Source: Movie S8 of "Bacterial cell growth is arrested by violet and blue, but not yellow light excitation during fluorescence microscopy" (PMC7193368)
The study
The authors examine how the excitation light used in fluorescence microscopy, at several wavelengths and doses, affects live bacteria of three model species.

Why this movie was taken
It is one of a set testing different doses of 405 nm (violet) laser light, as used in PALM single-molecule tracking. Exponentially growing Bacillus subtilis cells lie on an agarose pad containing growth medium; the exact strain is not stated for this movie. It is a single bright field view with no fluorescent marker described. Bright field images were taken every 5 min for 80 min; the cells then received 75 s of continuous laser light at 0.1% laser intensity (2.3 µW at the image plane), marked by grey frames, and were followed again in bright field. Frames are therefore not evenly spaced in time. The printed clock runs from 0 to 150 min; playback is 6 frames per second. Scale bar 10 µm.

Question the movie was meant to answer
What do the cells do before and after this dose of violet light?

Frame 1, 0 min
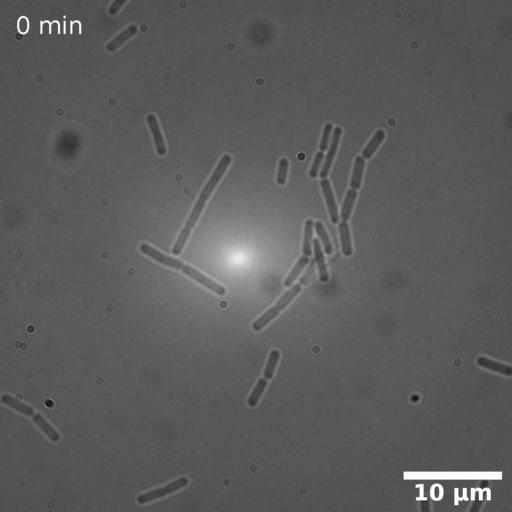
These are Bacillus subtilis cells, Gram-positive rods that grow by inserting new peptidoglycan along their side walls while keeping a nearly constant width. Each divides by building a septum at midcell, guided by the FtsZ ring. Daughters often stay joined until autolysins cut the shared wall, so chains are normal during exponential growth. With medium in the agarose and no label, the main readout is growth itself: elongation, septation and the spread of microcolonies, seen through the refractive contrast of dense cytoplasm.

The cells look like a healthy, growing population before any violet light. The rods are smooth and evenly dark, with no visible ghosts or bulges, and range from a lone cell of about 2.5 µm to a filament-like unit of about 11 µm whose faint notches suggest several cells not yet separated. Pairs and kinked end-to-end chains show recent divisions with daughters still attached or adjacent. One frame cannot prove growth; the coming 80 min will supply each cell's own baseline.

The experiment then asks whether 75 s of 405 nm light disturbs this cycle. In other work, violet light excites endogenous flavins and porphyrins, producing reactive oxygen species that can damage DNA, proteins and membranes, so slowed growth, blocked division or lysis are all possible outcomes.

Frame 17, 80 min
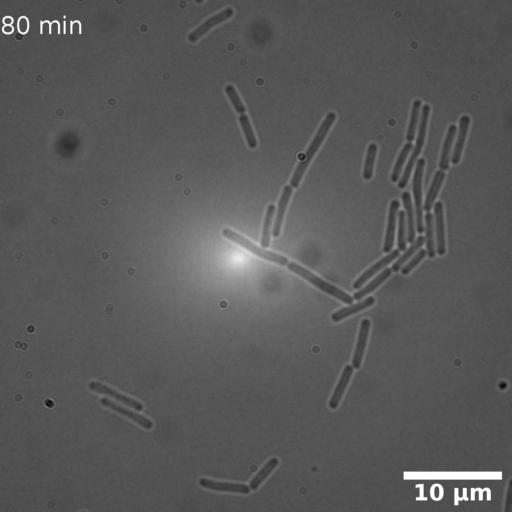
The population is growing and dividing before any violet light, and growth is speeding up, which gives a moving baseline. Followed individually, most units lengthen about 1.5 to 1.6-fold in 80 min, but unevenly: the pace corresponds to a doubling time of 3 to 4 h over the first half hour and only about 70 to 90 min over the last quarter hour. The cells are probably adapting to the pad at first; warming or better aeration could also contribute. The smallest cell grows less overall, from about 2.6 to 3.7 µm, without dividing.

Width stays constant, as expected if new wall is inserted along the sides. Septation continues: another isolated rod, about 4.3 µm at the start, constricts at its middle and is a clear pair by about 55 min, and the 11 µm filament resolves into at least three units totalling about 17 µm, supporting the earlier reading of its notches. As these units elongate against a neighbouring pair, their chain kinks and the end cell slides alongside the next. Other daughters also fold or slip side by side, probably as growth force strains partly cut septal walls.

The whole population's shift is sample drift, not motility. No cell has lysed.

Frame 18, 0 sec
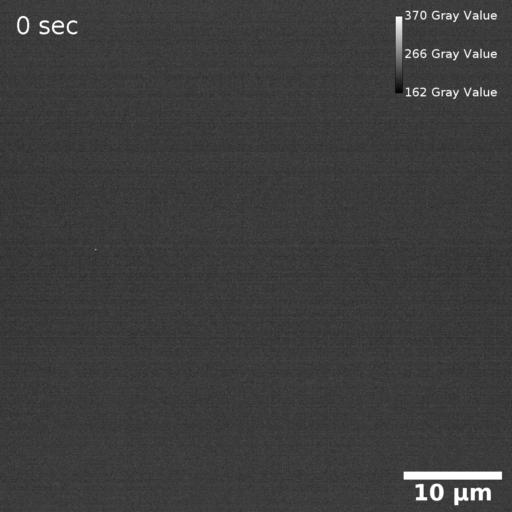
The cells are now at the start of the 75 s violet exposure, and their response cannot yet be read. The transmitted light that made the rods visible is off, so the empty field means lost contrast, not lost or lysed cells. The clock has restarted in seconds for this step.

No rod-shaped glow rises above camera noise, so any autofluorescence from flavins or porphyrins is too weak to detect at this 0.1% setting. This does not show that the cells absorb nothing: heme and porphyrins absorb strongly near 405 nm, and porphyrins can pass energy to oxygen without emitting much light. Whether that is happening here is a guess, and a frame stamped 0 sec may precede much of the dose.

At the latest pace, a doubling in about 70 to 90 min, 75 s allows only about 1% elongation. Any effect on growth must therefore be judged from the bright field images afterwards, against the pace the cells had just reached.

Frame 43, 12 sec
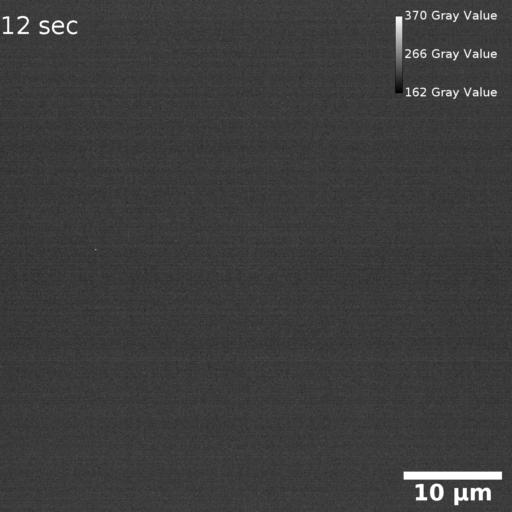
The cells show no detectable response over these 12 s of violet exposure. About 16% of the planned dose has been delivered if the laser is on throughout, yet no rod-shaped signal rises out of the camera noise, and nothing brightens or fades steadily. The single fixed speck is far smaller than a cell and is probably a camera pixel.

This strengthens the earlier reading. The 0 sec frame might have preceded the light, but the later frames should not have, so autofluorescence in the detected band really is too weak to see at this setting. There is also no sign of fluorescent photoproducts building up. Dark photochemistry, such as porphyrins passing energy to oxygen, would leave no trace here, so damage is neither shown nor excluded. Growth, septation and lysis cannot be followed until the bright field returns.

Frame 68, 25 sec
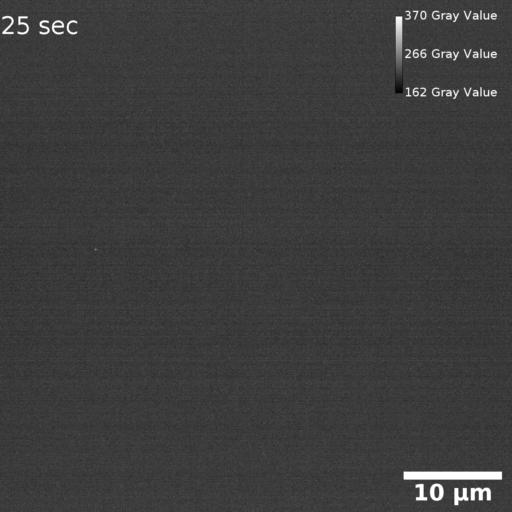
The cells again give no visible response, with about a third of the planned exposure delivered if the laser is on throughout. At 2.3 µW, 25 s amounts to roughly 58 µJ spread over the illuminated area, whose size is not stated. No rod-shaped signal emerges from the camera noise, and the faint camera banding matches no cell.

The lack of a gradual rise argues against a strong build-up of fluorescent photoproducts in the detected band. It cannot exclude weak emission or emission blocked by the filters, so the earlier conclusion about autofluorescence applies only to what this camera setting detects. Oxidative damage may be accumulating, or catalase and other defences may be keeping pace; both are guesses. Growth, septation and lysis still await the return of bright field.

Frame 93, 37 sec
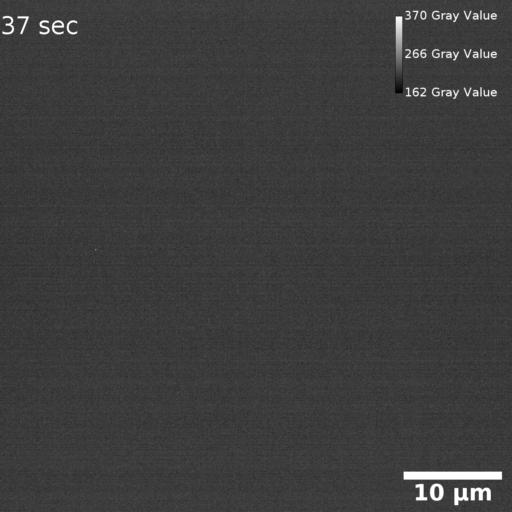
The cells still give no detectable response at about half the planned exposure, roughly 85 µJ if the laser has stayed on. No rod-shaped signal emerges from the camera noise between 25 and 37 sec, and no slow rise or fall appears. With no starting autofluorescence above noise, bleaching of flavins or porphyrins would be just as invisible as their excitation, so the flat signal says little about photochemistry inside the cells.

Even if oxidants are forming, most of the cells' answer would come later. In other work, *B. subtilis* meets peroxide by derepressing PerR-controlled genes such as catalase, and DNA damage by inducing the SOS response, which can delay division; both need minutes for transcription and translation. Whether this dose triggers either is a guess, to be tested by elongation and septation once bright field returns.

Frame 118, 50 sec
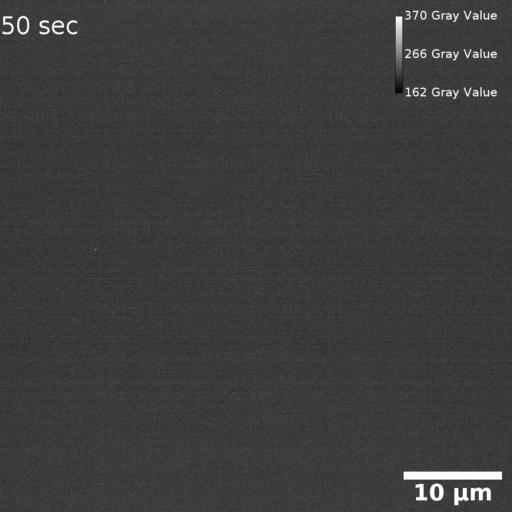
The cells remain without any detectable response at two thirds of the planned exposure, roughly 115 µJ if the laser has stayed on. Between 37 and 50 sec no rod-shaped signal rises out of the camera noise, and the background neither climbs nor falls steadily, so there is still no sign of fluorescent photoproducts building up in the cells to a visible level.

That tells us about emission only, not about health: a cell whose respiratory flavoproteins, membrane or DNA were being oxidised could look just as dark here as an unharmed one. If light-driven oxidants are forming, the final effect probably depends on whether their supply outpaces scavenging and repair, rather than on light dose alone. That is a guess these frames cannot test. Elongation, septation and survival after bright field returns remain the deciding evidence.

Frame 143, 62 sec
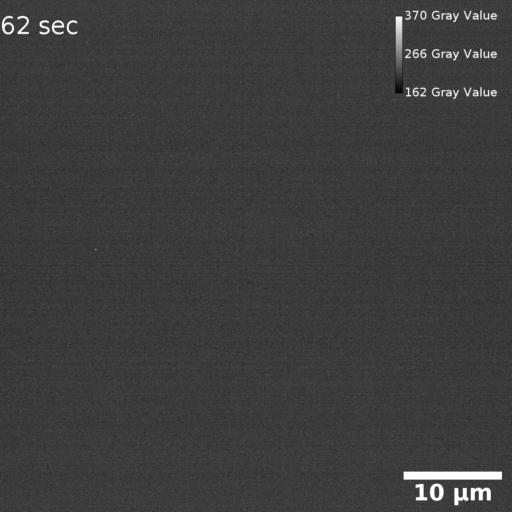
The cells still show no detectable response with about five sixths of the planned exposure delivered, roughly 143 µJ if the laser has stayed on. From 50 to 62 sec no rod-shaped signal emerges from the camera noise and the background shows no steady trend, so cell emission in the detected band has stayed below what this camera setting can resolve. Whether the cells are being harmed remains unknown.

The first bright field images should help separate possible outcomes. Damage to the membrane or respiratory chain would probably slow elongation early, because wall synthesis needs ATP and precursors. DNA damage with an SOS response could instead let rods lengthen while septation lags. If scavenging and repair cope, both should continue at about the earlier pace. These are expectations from other work, not events seen here.

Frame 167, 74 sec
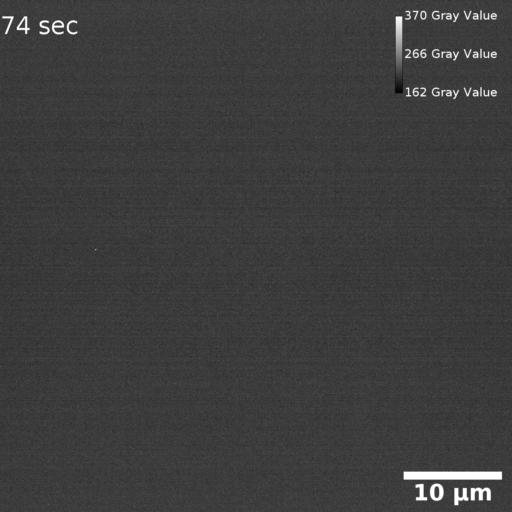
The cells have now received essentially the whole 75 s violet dose, about 170 µJ over the illuminated area if the laser stayed on, without any detectable emission. From 62 to 74 sec no rod-shaped signal rises from the camera noise and the background holds steady, so across the exposure neither autofluorescence nor fluorescent photoproducts reached a level this setting can resolve. Survival and growth remain unread.

When the light stops, new photochemistry stops with it, and short-lived species such as singlet oxygen vanish within microseconds. Any harm that persists would have to lie in longer-lived products: peroxides, oxidised lipids or proteins, damaged DNA, or altered medium around the cells. Whether any formed here is a guess. A brief growth pause followed by recovery would suggest repairable damage, while lasting arrest would suggest that repair or energy supply had failed.

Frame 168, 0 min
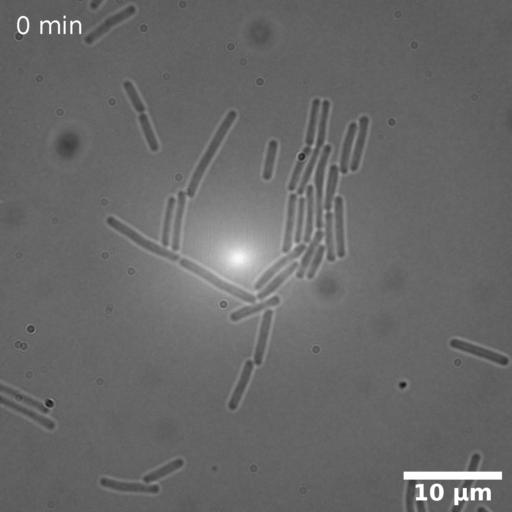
The cells have come through the 75 s violet exposure physically intact, and they have also grown since they were last seen. Followed units are 11 to 15% longer than in the last image before the light, the smallest cell going from about 3.7 to 4.1 µm. The exposure itself allows only about 1%, so at the pre-light pace roughly a quarter of an hour of growth was not recorded. How much of it fell before or after the light cannot be told, so this clock's zero may not mark the end of the exposure.

With bright field back, the rods are smooth and dense, of normal width, without visible ghosts, bulges or shrunken cytoplasm. Because *B. subtilis* holds high turgor, gross envelope rupture should have cost the cells their contents and contrast, so this argues against immediate mass lysis. The paler rods near the central glare are affected by uneven illumination, not evidently by cytoplasm loss.

Survival of the envelope does not mean survival of growth machinery. Membrane depolarisation, oxidised enzymes or DNA breaks could leave a rod looking just like this. The longest unit, about 10 µm, already measured about 8.6 µm before the light, so its length does not indicate an SOS block. Elongation and division from here will be the test.

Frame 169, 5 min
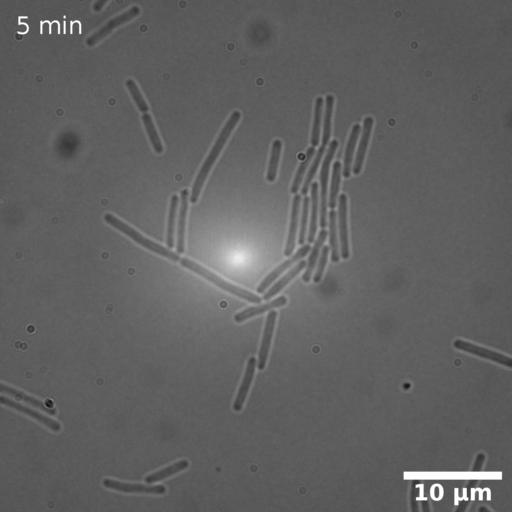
The cells are still elongating after the violet dose, so wall synthesis has not stopped. The smallest, lone rod goes from about 4.1 to 4.3 µm, and units I can follow end to end gain roughly 4 to 7%. The pace reached just before the light predicts about 4 to 5% in 5 min. Reading each cell pole is uncertain by a few percent, so this shows no slowing but cannot establish a faster rate.

Growth is also pushing neighbours: the free pole of the long rod at the edge of the group advances against the general sample drift, and the longest rod slides further alongside the tip of the adjacent pair.

Continued elongation at constant width suggests that the energy supply, precursor production and turgor still suffice, arguing against rapid metabolic collapse. It does not clear DNA damage, since an SOS block would let rods lengthen without dividing. No new septum or separation is clear yet, and 5 min is too short to call that a delay. No cell has lysed.

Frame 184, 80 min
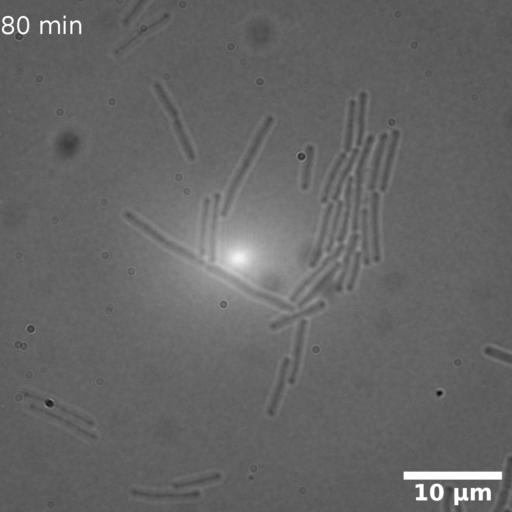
The cells stop growing after a short delay and stay arrested. Elongation keeps its full pre-light pace, 5 to 7% per 5 min, only until about 10 min; it falls to 2 to 3% by 15 min and 1 to 2% by 20 min, and is essentially over by 25 min. The lone rod ends near 4.7 µm, and isolated units have gained only about 10 to 13% since 5 min, although the pre-light pace would have roughly doubled them. The separate two-cell unit folds side by side while growth lasts, then holds its position. No clear new separation appears.

Because elongation and division both stop, a division-only SOS block with continued filamentation does not fit; in other work the SOS inhibitor YneA delays division and cells become longer (PMC6051672). Lasting oxidative damage to membrane, respiration or biosynthesis is a likely guess, with remaining ATP and wall precursors perhaps sustaining the first minutes. The lone rod stopping with the crowded cells argues against local nutrient depletion. In a companion movie, cells given the same power for only 15 s kept lengthening and separating for the 55 min followed, which favours dose over a general effect of mounting, though it was a different pad.

Rods keep their shape without bursting. They look paler late on, especially the peripheral pair; focus drift or falling cytoplasmic density could explain this, so arrest is shown but death is not.

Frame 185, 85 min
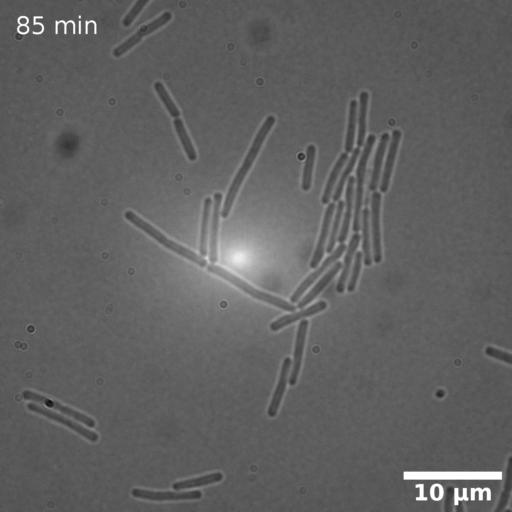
The cells remain arrested but still hold dense cytoplasm inside intact walls. The lone rod stays near 4.7 µm, and the longest undivided-looking rod, about 11.5 µm, shows no measurable gain, although the pre-light pace would have added roughly 0.5 µm. Neighbours in the cluster keep their positions, so no growth force is pushing them apart.

The rods look darker and sharper all at once because focus has been restored. The peripheral pair is now as dense as the rest, so its late paleness was mainly focus drift, not falling cytoplasmic density. The clear gap in the isolated end-to-end pair is a division site that had already opened before the light; its outer poles have not moved apart.

Retained contents argue against lysis or gross leakage, but not for viability. In other work, 405 nm light inactivated bacteria without evident increase in lysis, possibly through membrane depolarisation or inactivated membrane proteins (PMC8005082). A reversible halt and non-lytic death both remain possible here.

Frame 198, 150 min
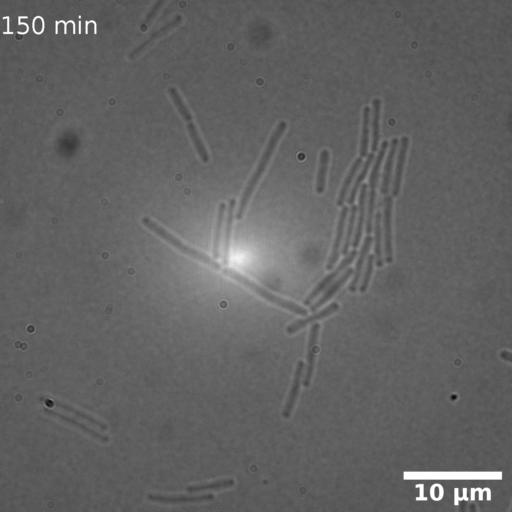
The cells stay arrested to the end of the movie. From 85 to 150 min neither elongation nor a new division is visible, although the pre-light pace would have added about 80%. The halt has therefore lasted about two hours, longer than one doubling time at that pace, which counts against a brief pause that repair soon relieves. The population still shifts together by sample drift.

The rods instead shorten slightly: the lone rod goes from about 4.7 to 4.5 µm and the longest from about 11.5 to 11.2 µm by 145 min, and the separate two-cell unit loses 3 to 4% as well. The change in any one cell is near reading error, but all go the same way while focus is steady. Distances between unconnected cells stay almost the same, so the pad is not visibly contracting beneath them. Falling turgor, or a drying pad that concentrates the medium and draws water out, could relax the elastic wall; which one is a guess. Only the final image pales, and that is probably focus drift, not leakage.

Failed energy supply or biosynthesis after oxidative damage remains my best guess. Intact rods that never resume growth fit non-lytic death or deep stasis; only a regrowth test, with unexposed controls, would settle which.

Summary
*B. subtilis* rods grow by inserting new wall along their sides at constant width under turgor, and divide by septation. Before the light (first clock, 0 to 80 min) the cells did both: most units lengthened about 1.5 to 1.6-fold, speeding up from a doubling time of 3 to 4 h to about 70 to 90 min, new daughters appeared, and growth pushed chains into kinks and side-by-side packing. During the 75 s violet exposure (0 to 74 sec) no cell emission rose above camera noise, and the rods themselves could not be seen.

When bright field returned (second clock, 0 min) the cells were intact and 11 to 15% longer than last seen, so roughly a quarter of an hour of growth went unrecorded around the exposure. They kept the full pre-light pace for about 10 min, slowed by 15 to 20 min and stopped by about 25 min. No clear new division followed, and the lone rod stayed near 4.5 to 4.7 µm to 150 min, with several units shortening by 3 to 4% late on. The rods kept their shape without visible lysis; late paling is probably focus drift. Oxidative damage to energy supply or biosynthesis is my best guess at the cause.

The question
The cells grow and divide before the light; afterwards they elongate briefly, then stop growing and dividing for about two hours without bursting. The movie answers this clearly as description. The first-clock frames from 0 to 80 min show growth; the second-clock frames at 0 and 5 min show intact rods still elongating; those at 80, 85 and 150 min show the arrest.

It answers only partly whether violet light caused the arrest, because no unexposed cells share this pad. Timing and each cell's own baseline favour it. So does a companion movie in which the same power for 15 s, one fifth of the exposure, left cells lengthening and separating for the 55 min followed, after a similar total time since mounting. A fault of this pad is thus less likely but not excluded. The grey frames report no growth, and the movie cannot separate death from stasis.

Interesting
First, elongation kept its pace for about 10 min on the second clock before fading. The true delay after the light may be longer, because some of the unrecorded growth could have followed it. Cells may run on remaining ATP and wall precursors, or oxidants may act slowly, within the cells or from altered medium. I am fairly sure of the delay, unsure of its length and cause. Membrane-potential and ATP reporters, catalase in the pad, and unexposed cells placed on pre-lit pads would test this.

Second, elongation and division stopped together, without filamentation or lysis, and the rods then shortened by a few percent while distances between separate cells held. This suggests a broad metabolic halt rather than a division-only SOS block; I am confident of the arrest, fairly confident of the small shortening, and unsure whether lost turgor or a drying pad causes it. An SOS reporter, a permeability dye, regrowth on fresh medium and osmotic shifts to test turgor would help.

Third, the arrest came without detectable emission, so weak autofluorescence may not mean low phototoxicity. Dark absorbers such as heme or weakly emitting porphyrins are a guess. Porphyrin-synthesis mutants, oxygen removal and a wavelength series would test it.

